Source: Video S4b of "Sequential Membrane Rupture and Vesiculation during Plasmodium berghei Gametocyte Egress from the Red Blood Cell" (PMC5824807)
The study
The authors film how male and female gametocytes of this rodent malaria parasite leave the red blood cell after activation, which normally happens in the mosquito's blood meal. Two membranes surround the parasite: the parasitophorous vacuole membrane and, outside it, the red blood cell membrane. They combine live high-speed video with antibody labelling and electron microscopy.

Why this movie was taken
It is one of the live recordings of a female gametocyte. It is the middle part of one recording split into three files (S4a, S4b, S4c); this part lasts one minute. Infected mouse blood was diluted 1:100 in activation medium containing xanthurenic acid, and observation began about two minutes later. Single panel, differential interference contrast, 100x objective, high-speed camera; greyscale, with no fluorescent marker. The parasite strain used for the videos is not specified. Several blood cells are in view, and no label marks the cell of interest. No clock or scale bar is printed in the frames shown.

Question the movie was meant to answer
What happens to the gametocyte, its host red cell and the surrounding membranes after activation, in what order and how fast?

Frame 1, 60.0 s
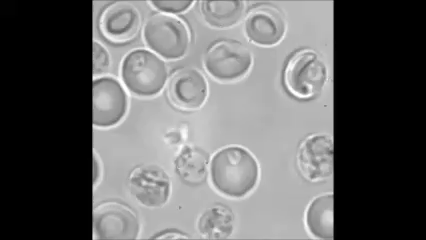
A female *Plasmodium berghei* gametocyte is already partway out of her red cell. She is most likely the pale, round, weakly contrasted cell touching an infected red cell: in the preceding part of this recording a stream of membrane burst from one point of this cell about 26 s ago, and small vesicles still sit on that side. From other work, xanthurenic acid and a temperature change raise cGMP and calcium, proteins of the osmiophilic bodies are needed for egress, and the vacuole membrane breaks before the red cell membrane; in one wild-type count 91% of females had lost the first and 69% had breached the second (PMC7349110). The vesicles are therefore probably vacuole membrane pushed out through a hole in the host membrane, though nothing here labels either.

Her dark grains are probably hemozoin, and her pallor means that little host haemoglobin is left. Several denser granular parasites keep closed outlines; their stage and sex are unknown. Round red cells with small inclusions probably hold young parasites, and the smooth cups and discs are mostly uninfected. One cell forms a crescent around a paler body, either a parasite or a deformed red cell.

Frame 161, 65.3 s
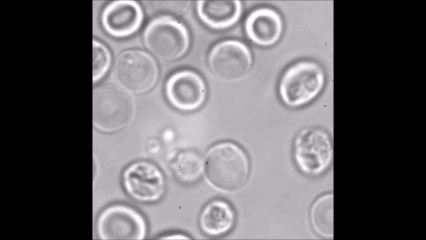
The pale female shows no second burst in these five seconds; the membrane she has expelled stays at one side of her. A dark rounded vesicle and a brighter one lie there, and a bright strand seems to join them to her edge until about 63.5 s. That could be membrane still attached at the exit site, or glare from bodies out of focus. Her grains keep shifting within a round outline, probably hemozoin crystals moving in fluid cytoplasm.

The round red cells, including those with young parasites, pale together in the last second while neighbouring discs gain bright rims. A change of focus explains this better than haemolysis, which would strike cells one by one.

The denser granular parasites stay rounded and closed. The crescent-bearing cell tilts and now shows a paler body inside a continuous oval outline, which favours an enclosed parasite, though focus also contributes.

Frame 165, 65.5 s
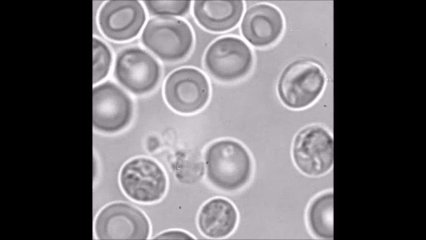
No membrane opens in these 0.2 seconds; the red cells have kept their haemoglobin. The discs and the infected round cells all regain dense interiors and sharp edges together as focus returns, and a lysed cell could not refill, so this confirms that the earlier paling was optical.

The faint, ragged-looking body touching the infected red cell is the egressing female herself. Her low internal density, beside red cells that have regained theirs, fits a host that has lost or been emptied of its haemoglobin. Her edge breaks up only because focus moved. The expelled vesicles change from bright to dark or ring-like in the same step, as small transparent membrane sacs would, and none is newly released.

The denser granular parasites stay rounded, each within a smooth, closed outline and without a visible rim of haemoglobin-filled host cytoplasm. The oval, crescent-bearing cell still encloses a pale round body beside a dense band.

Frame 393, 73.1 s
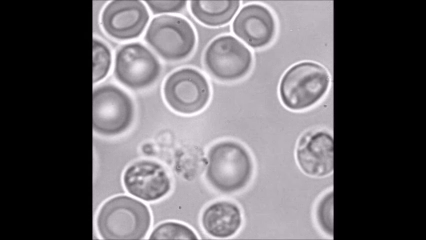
The female holds a stable round shape half a minute after her first opening. From about 68 s, whenever focus suits her, she shows a complete edge about two-thirds as wide as the red cell beside her, with dark grains lined along it, probably hemozoin under the surface. Only one contour is seen, so the host membrane has either closed down onto her or been lost at this point; this view cannot say which. Her outline breaks up briefly at 73 s with focus.

Two expelled vesicles resolve on her vesicle-bearing side, a pale ring-like one and a darker one nearer the lower-left granular parasite. They keep their distance from each other, and no further stream appears.

The infected red cells keep their dense haemoglobin. The granular cell at the field's edge shows a dark arc around a rounded domain that varies with focus, and the lower-left one's grains rearrange within a closed edge; neither is seen to open.

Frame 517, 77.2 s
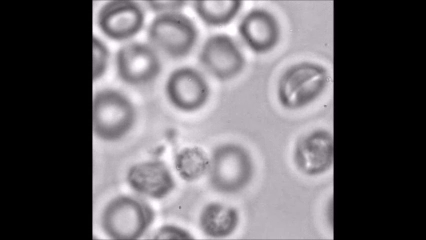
The female neither shrinks nor bursts further in these four seconds; she keeps a continuous outline and the same width while focus swings around her. Dark grains stand out along her edge. The two larger vesicles stay beside her, and at about 77 s a third, smaller body is visible between them and her edge, close to where the membrane came out. It may have been hidden earlier, because no budding is seen.

The infected red cells remain sealed. The round one in the upper group recovers its inclusions and smooth edge each time focus returns; between returns its centre flares brightly, as expected if concentrated haemoglobin still makes the cell act as a small lens. The female never flares this way, which fits her lack of haemoglobin-filled host cytoplasm.

The lower-left granular parasite looks angular at the end, but it was closed and rounded less than a second earlier, so this is not rupture.

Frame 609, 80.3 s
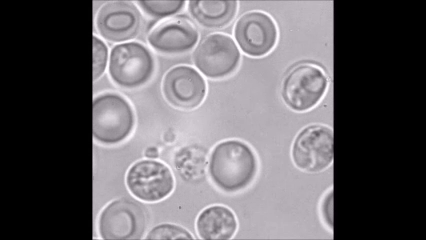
The female is unchanged in these three seconds: round, pale and the same width, with the expelled vesicles beside her. When focus settles on a new plane at the end, her edge fades to loose grains, as it did before recovering earlier, so she is not breaking up. One vesicle sits almost against the lower-left granular parasite, but its history places it with the female's cluster and not with that cell.

The lower-left parasite then shows a smooth, round, continuous edge, so its angular shape was optical. The infected red cells stay dense and show their inclusions sharply, as expected of young parasites in unlysed hosts. The dark arc in the parasite at the field's edge gives way to scattered grains inside one closed outline, so it depends on the focal plane and does not report rounding up.

The crescent-bearing cell shows a pale round compartment and dark grains, making a pigmented parasite more likely than a deformed red cell.

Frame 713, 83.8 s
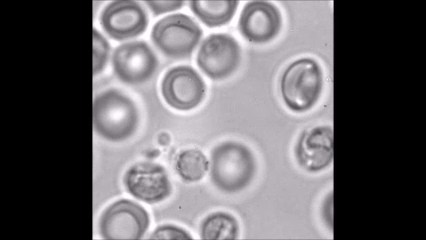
The female stays intact and the same size over these 3.5 seconds. She fades to scattered grains near 81.8 s and regains a complete outline by 82.6 s, so her surface is continuous at the resolution of this view. The largest vesicle keeps a smooth, round outline about a third of her width, with a smaller body between it and her edge. Their staying on one side fits membrane that left through a single opening, as the earlier burst did; a hidden tether or still fluid could keep them there.

The infected red cells keep their haemoglobin: the one in the close-up loses its inclusions and gains a bright, lens-like centre only as focus moves.

The lower-left granular parasite shows a bright line with grains on both sides inside a closed edge. It is an internal interface of a cell that is not egressing here, and its contrast changes with focus.

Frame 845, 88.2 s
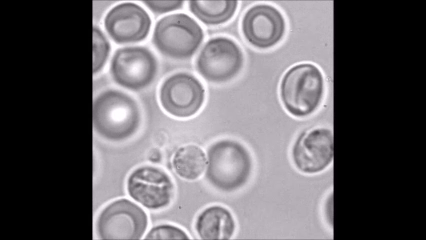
No new opening appears in these 4.4 seconds. The female keeps her width and round shape, and her grains spread over more of her face at 84.5 to 85 s, probably hemozoin at another depth. She and her vesicles fade together at 86.0 s and recover by 86.7 s. The three vesicles then stand clear of one another: a large pale one, a darker one near the lower-left parasite, and a small one close to her edge. Their weak contrast suggests dilute contents, as in membrane sacs, and not packets of haemoglobin.

The lower-left granular parasite still holds its straight internal line, bright at most focal settings and darker at 86.0 s. Its return suggests a lasting cleft or folded membrane inside a closed cell, so it is not a sign of egress. The granular cell at the lower edge also shows a bright slit that varies with focus. The red cells stay dense.

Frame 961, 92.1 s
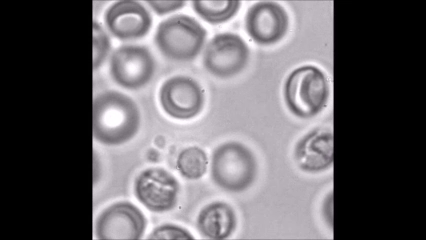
The female persists as a closed, grain-filled sphere, nearly a minute after her first opening, with no further burst in these four seconds. After one focus shift at the start the plane holds fairly steady, and her outline and width do too, so she is neither swelling nor visibly shedding more membrane. Three expelled vesicles remain on one side of her. The largest fades between about 90 and 91.5 s and then recovers while the darker one stays sharp, which shows that they lie at different depths.

In the lower-left granular parasite, the internal line stays nearly straight until about 90 s, then becomes a broken zigzag by 92.1 s within a still-rounded outline. A flexible membrane or cleft folding would produce this, as would slow rolling. In the granular cell at the lower edge, dark grains, probably hemozoin, line up along a bright slit.

The crescent-bearing cell and a nearby uninfected disc tilt together, and the infected red cells stay sealed.

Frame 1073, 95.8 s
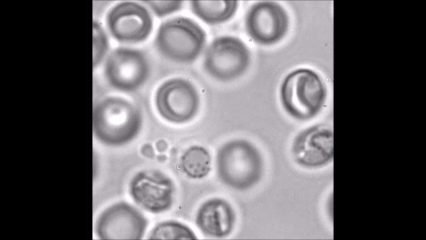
The membrane expelled by the female resolves into more pieces: beside the large pale vesicle and the dark one, a small body becomes distinct by about 95 s, giving four with the one nearest her edge. The small body separates from the dark vesicle's outline, so the two probably overlapped; division of one sac is also possible. No new stream leaves the female. She stays round and unchanged in width, now showing discrete dark grains on her edge and face, probably hemozoin crystals.

A dark spot and, later, a bright curved rim grow at the upper side of the large left-hand red cell. Its haemoglobin is retained, and the rim reaches the cell's own edge, so a second body overlapping it fits better than an internal parasite.

The lower-left granular parasite's zigzag line relaxes into a smoother curve, as a flexible cleft or a slowly rolling cell would show. The parasite at the field's edge keeps its folded arc inside a closed outline.

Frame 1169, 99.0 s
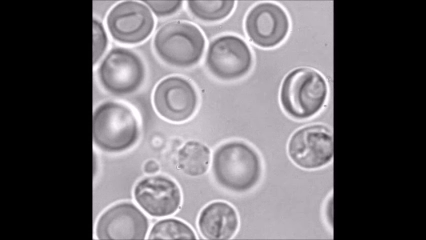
The expelled vesicles spread out while the female stays put. From about 97.4 s the group loosens, and by 99.0 s the dark vesicle lies against the lower-left granular parasite, the largest is at another depth, and smaller ones remain near the female's edge. They are separate bodies, probably carried by fluid flow and Brownian motion, so most are not held firmly to her. None is seen leaving any other cell.

The female's width does not change. Her edge becomes faint and scalloped at 99 s with focus, so she is not disintegrating; the scallops may be grains or small blebs at her surface.

The large left-hand red cell keeps its haemoglobin while a curved bright rim crosses one side and a dark patch comes and goes, as expected of another body overlapping it. The lower-left parasite ends with a smooth, continuous outline, so the earlier fading of its edge was optical.

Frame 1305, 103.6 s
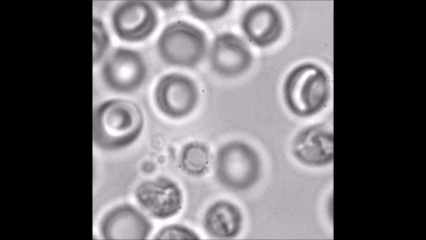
The female remains a smooth, round body of constant width, more than a minute after her first opening. At 101 to 103 s dark grains bead her whole edge around a clearer centre. They could be hemozoin lying under her surface or small pieces of host membrane on it; contrast alone cannot separate these. Small, elongated bodies lie close against the vesicle-bearing side of her edge, and the larger vesicles remain beyond them, at differing depths. This could be membrane still leaving or sticking at the exit site, but no vesicle is seen to detach.

The lower-left granular parasite shows a notch at 100.5 s and 103.6 s that coincides with focus shifts, with a smooth closed outline between, so it is not a breach. The large left-hand red cell keeps its haemoglobin under a dark crescent and a curved rim, most simply another body overlapping it. In the granular cell at the lower edge, the slit and grains change direction, by rotation or focus.

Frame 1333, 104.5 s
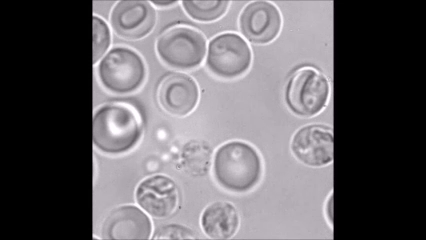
A single focus sweep passes through all the cells in this 0.9 seconds, and no membrane opens. The female goes from a sharp, beaded outline at 104.0 s to a faint one at 104.5 s without losing her round shape. Her four expelled vesicles brighten one after another, showing that they are distinct bodies at different depths; the nearest lies almost on her edge, and nothing indicates new release.

Three round red cells keep dense haemoglobin as small ring-like or vacuolar inclusions sharpen in them, consistent with young parasites in sealed hosts. The crescent-bearing cell's paler half shows small round bodies and grains behind a curved boundary, which strengthens the case for an enclosed parasite of unknown stage.

The lower-left granular parasite's notch disappears by 104.2 s, leaving a smooth, rounded edge, and its folded internal line returns. The dark crescent on the large left-hand red cell blurs, so its shape depends strongly on focus.

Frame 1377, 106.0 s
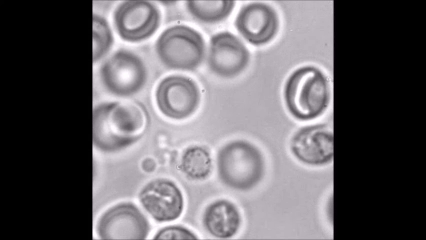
No membrane opens in these 1.5 seconds. The focus swings one way and returns, then moves the other way, and the female goes with it: near-transparent with a thin double-looking edge at 105.0 s, sharply outlined by 105.5 s. A second contour seen only at that setting cannot be taken as the host membrane. The nearest vesicle touches her edge at 105.0 s, still on the side where membrane was expelled.

The infected red cells' paling at 105.0 s is not haemolysis, because they recover. At that moment the upper-left one's inclusion resolves into a small pale body with dark dots, as expected of a young parasite in a sealed host.

A smooth, rim-bounded circle now overlaps the large left-hand red cell and crosses its edge. The host's haemoglobin is unchanged, so this is probably a second body lying over or under it. The lower-left granular parasite keeps its internal line and a closed edge.

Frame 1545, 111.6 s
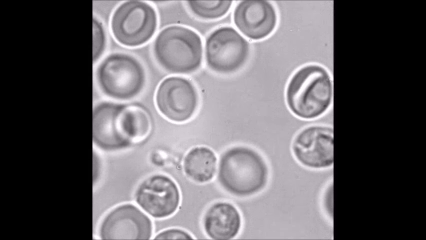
The expelled vesicles draw together again beside the female while she stays unchanged. The larger two, apart at 109.7 s, meet by 111.6 s, which fits passive drift, and a small vesicle keeps close to her edge on the same side. She is round, about two-thirds as wide as the red cell touching her, with grains spread along her edge, so there is no further shrinkage nearly 80 s after her first opening.

The infected red cells keep their haemoglobin in a fairly steady plane; the upper one holds a small ring-like body with a dark dot throughout, as expected of a young parasite.

The circle on the large left-hand red cell extends well beyond that cell's edge by 111.6 s, with a dark zone where the two overlap. It is another body, and nothing is seen crossing the membrane. The lower-left granular parasite stays closed around its bright internal cleft, while grains in the lower-edge cell form new patterns, probably by rolling or cytoplasmic motion.

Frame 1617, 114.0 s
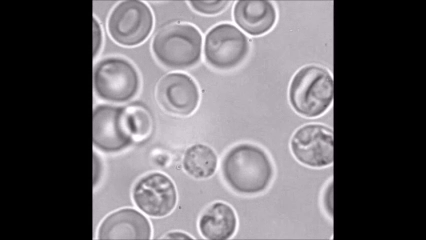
The female begins to part from the infected red cell beside her, and her vesicles stay with her. That cell moves away from about 112 s without a visible tether, so its contact with her was incidental, and it keeps its haemoglobin and its own young parasite. Between her edge and the vesicle cluster, the small vesicle now shows as a round, rimmed body. It could have grown, or simply come into focus. She keeps her width, and no new burst occurs.

The lower-edge granular cell changes most among the others: its scattered contents give way from about 112.8 s to a dark curved mass along one side, leaving a paler wedge inside a closed outline. Rolling that brings pigment into view, or a dent in the cell, fits without any rupture. In the lower-left parasite, the bright cleft tilts and then breaks into branching ridges, suggesting a folded internal membrane or rotation.

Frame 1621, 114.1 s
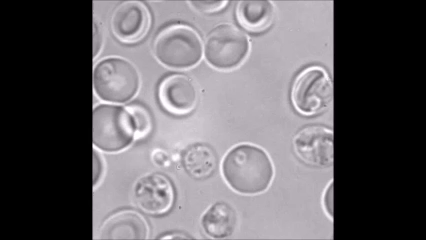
No membrane opens in this 0.1 seconds. Nearly every cell changes at once, which is a jump in focus and too fast and too widespread for haemolysis. The female's sharp edge turns into a thin ring around a few dark grains, and her nearest vesicle becomes a bright spot against her edge; both were there before the jump.

The infected red cells keep their haemoglobin: in the upper-left one and the one near the female, a small ring-like body with a dark dot or pale centre comes into view inside an unbroken edge, as expected of young parasites in sealed hosts.

The lower-edge granular cell's dark curved mass breaks up into blurred patches, so much of that shape depended on focus. The field-edge parasite's outline turns faint in the same jump, which is no sign of rupture. In the lower-left parasite, the branching ridges give way to dark clumps, probably hemozoin or folded membrane at another depth.

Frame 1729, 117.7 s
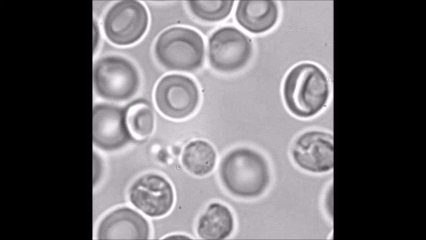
The female stands clear of the infected red cell by 116 s and remains round and the same width, with the vesicle cluster still on her far side. Separated from that neighbour, she shows no trailing sheet of host membrane. Her second contour at 115 to 117 s appears only with focus, as similar dark rings do around other cells, so the host membrane's fate is still open. No new burst occurs.

The body overlapping the large left-hand red cell slides off it. By 116.5 s it shows a rim and central dimple of its own, so it is probably a small, tilted red cell, and the larger cell remains dense.

The lower-edge granular cell's dark curved mass returns at 114.7 s, and by 117.7 s grains are spread through an indented, apparently closed outline, by rolling or internal rearrangement. The lower-left parasite's zigzag cleft also returns inside a smooth edge. Neither parasite shows egress.

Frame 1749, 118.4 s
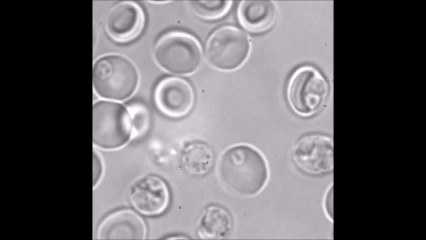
No membrane visibly opens in these 0.7 seconds; cells throughout the field change abruptly at 118.1 s and again at 118.3 s, as expected of focus steps. The female's edge fades and turns scalloped while the grains or small blebs along it sharpen, as at earlier settings, so this is not disintegration. The vesicles stay beside her.

The upper-left infected cell and the one near the female lose their lens-like glare and reveal small ring-like bodies with paler interiors, probably young asexual parasites, inside unbroken, smooth outlines.

The crescent-bearing cell again shows a small round body with a dark centre at one end of its dense band, as it did at 114.1 s. Its reappearance at a similar focus supports a lasting compartment, perhaps a vacuole. The lower-left parasite's bright cleft turns into dark, branching ridges within a closed edge, so the reversal is optical.

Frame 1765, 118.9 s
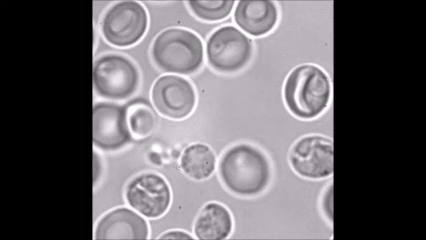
No membrane opens in this half second. One continuous focus sweep passes through the cells, and the female recovers her full outline and grainy edge, which again rules out disintegration; her vesicles stay close by. The young parasites in the left-hand infected cell and the one near her blur as their hosts regain bright, lens-like centres, so both hosts still hold concentrated haemoglobin, unlike the female. In the upper infected cell a small dark-centred body sharpens, probably another young parasite at a different depth.

The denser granular parasites end with complete, smooth edges. The lower-left one's dark ridges return to a bright, branching cleft, and the field-edge one regains its folded arc; both are recurring internal structures. The lower-edge cell is now nearly smooth in outline, so the indentation at 117.7 s was at least partly optical. The crescent-bearing cell's small round body fades inside an intact rim.

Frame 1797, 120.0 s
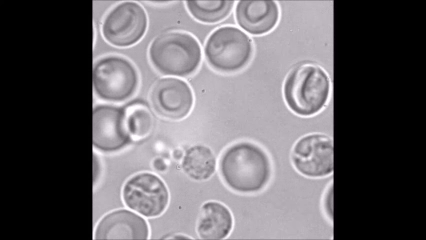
This part of the recording ends with the female round, compact and apart from the neighbouring red cell, about 86 s after membrane first burst from her host. She has kept her width, and the expelled vesicles sharpen separately on one side of her, the nearest at her edge. No second rupture or new release is seen, so the moment she becomes wholly free of host membrane cannot be placed in this minute.

The lower-edge granular cell's outline grows notched from about 119.1 s, and by 120.0 s a pale area lies beside dark grains with its edge almost lost on one side. An uninfected disc loses its rim on the same side from 119.5 s while keeping its haemoglobin, so focus or tilt is the safer reading. Nothing is expelled at the notch.

The lower-left parasite stays closed, with a wavier fold inside. The young parasites' hosts remain dense, and scattered grains in the crescent-bearing cell suggest a pigmented parasite.

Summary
The female of this recording is most likely the pale, grain-rimmed sphere beside an infected red cell, and this minute (60 to 120 s) shows the aftermath of her first opening. In the preceding part, at about 34 s, a stream of membrane burst from one point of this cell; afterwards the cell narrowed by about a quarter and vesicles were left on that side. The females in two other recordings of the study are similar pale granular cells that also expel material from one spot. Here she stays round and about two-thirds as wide as the neighbouring red cell from 68 to 120 s. Her vesicles, two clearly resolved at 66 s and four by 95 s, loosen at 97 to 99 s and regroup by 111 s, with the nearest close to her edge. The neighbouring red cell drifts off from about 112 s without a tether. No second burst is seen. Denser granular parasites keep closed outlines for most of the minute and show no release, and red cells with probable young parasites keep their haemoglobin; their brief palings are focus changes.

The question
This part alone answers little about order, because the opening precedes it. Read with the preceding part, membrane leaves through one site within a fraction of a second, and the female then sits beside the expelled vesicles for at least 86 s without another abrupt step. From other work the vacuole membrane breaks before the red cell membrane (PMC7349110), so the vesicles are probably vacuole membrane expelled through a hole in the host membrane; no label here proves it. Whether the host membrane has been lost or has closed down onto her is not resolved, since only one contour is seen at good focus. In the following part she keeps the same size with vesicles nearby, so the end of egress cannot be timed there either. The lower-edge parasite's indentation at 114 to 120 s recurs in that part without expelling anything, so it is not evidence of egress.

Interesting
First, the vesicles stay on one side of the female, yet spread and regroup. A single lasting pore with membrane held at its lip could explain the nearest one, and passive drift the others; I have moderate confidence. Live labels for the vacuole membrane and the red cell membrane would show which membrane they carry and whether any is tethered.

Second, the female's width holds steady after the earlier narrowing. Collapse of a swollen host around her, or loss of the host membrane, could both explain the earlier drop; I am unsure which. A red cell membrane dye with a fluorescent female cytoplasm would tell them apart.

Third, the lower-left parasite's internal cleft bends and branches but was already present at the start of the recording, so it is probably a lasting fold or pigment-lined cleft seen at changing angles, and not a stage of egress. It may be a late asexual parasite or a gametocyte that did not respond; a sex-specific reporter would decide.

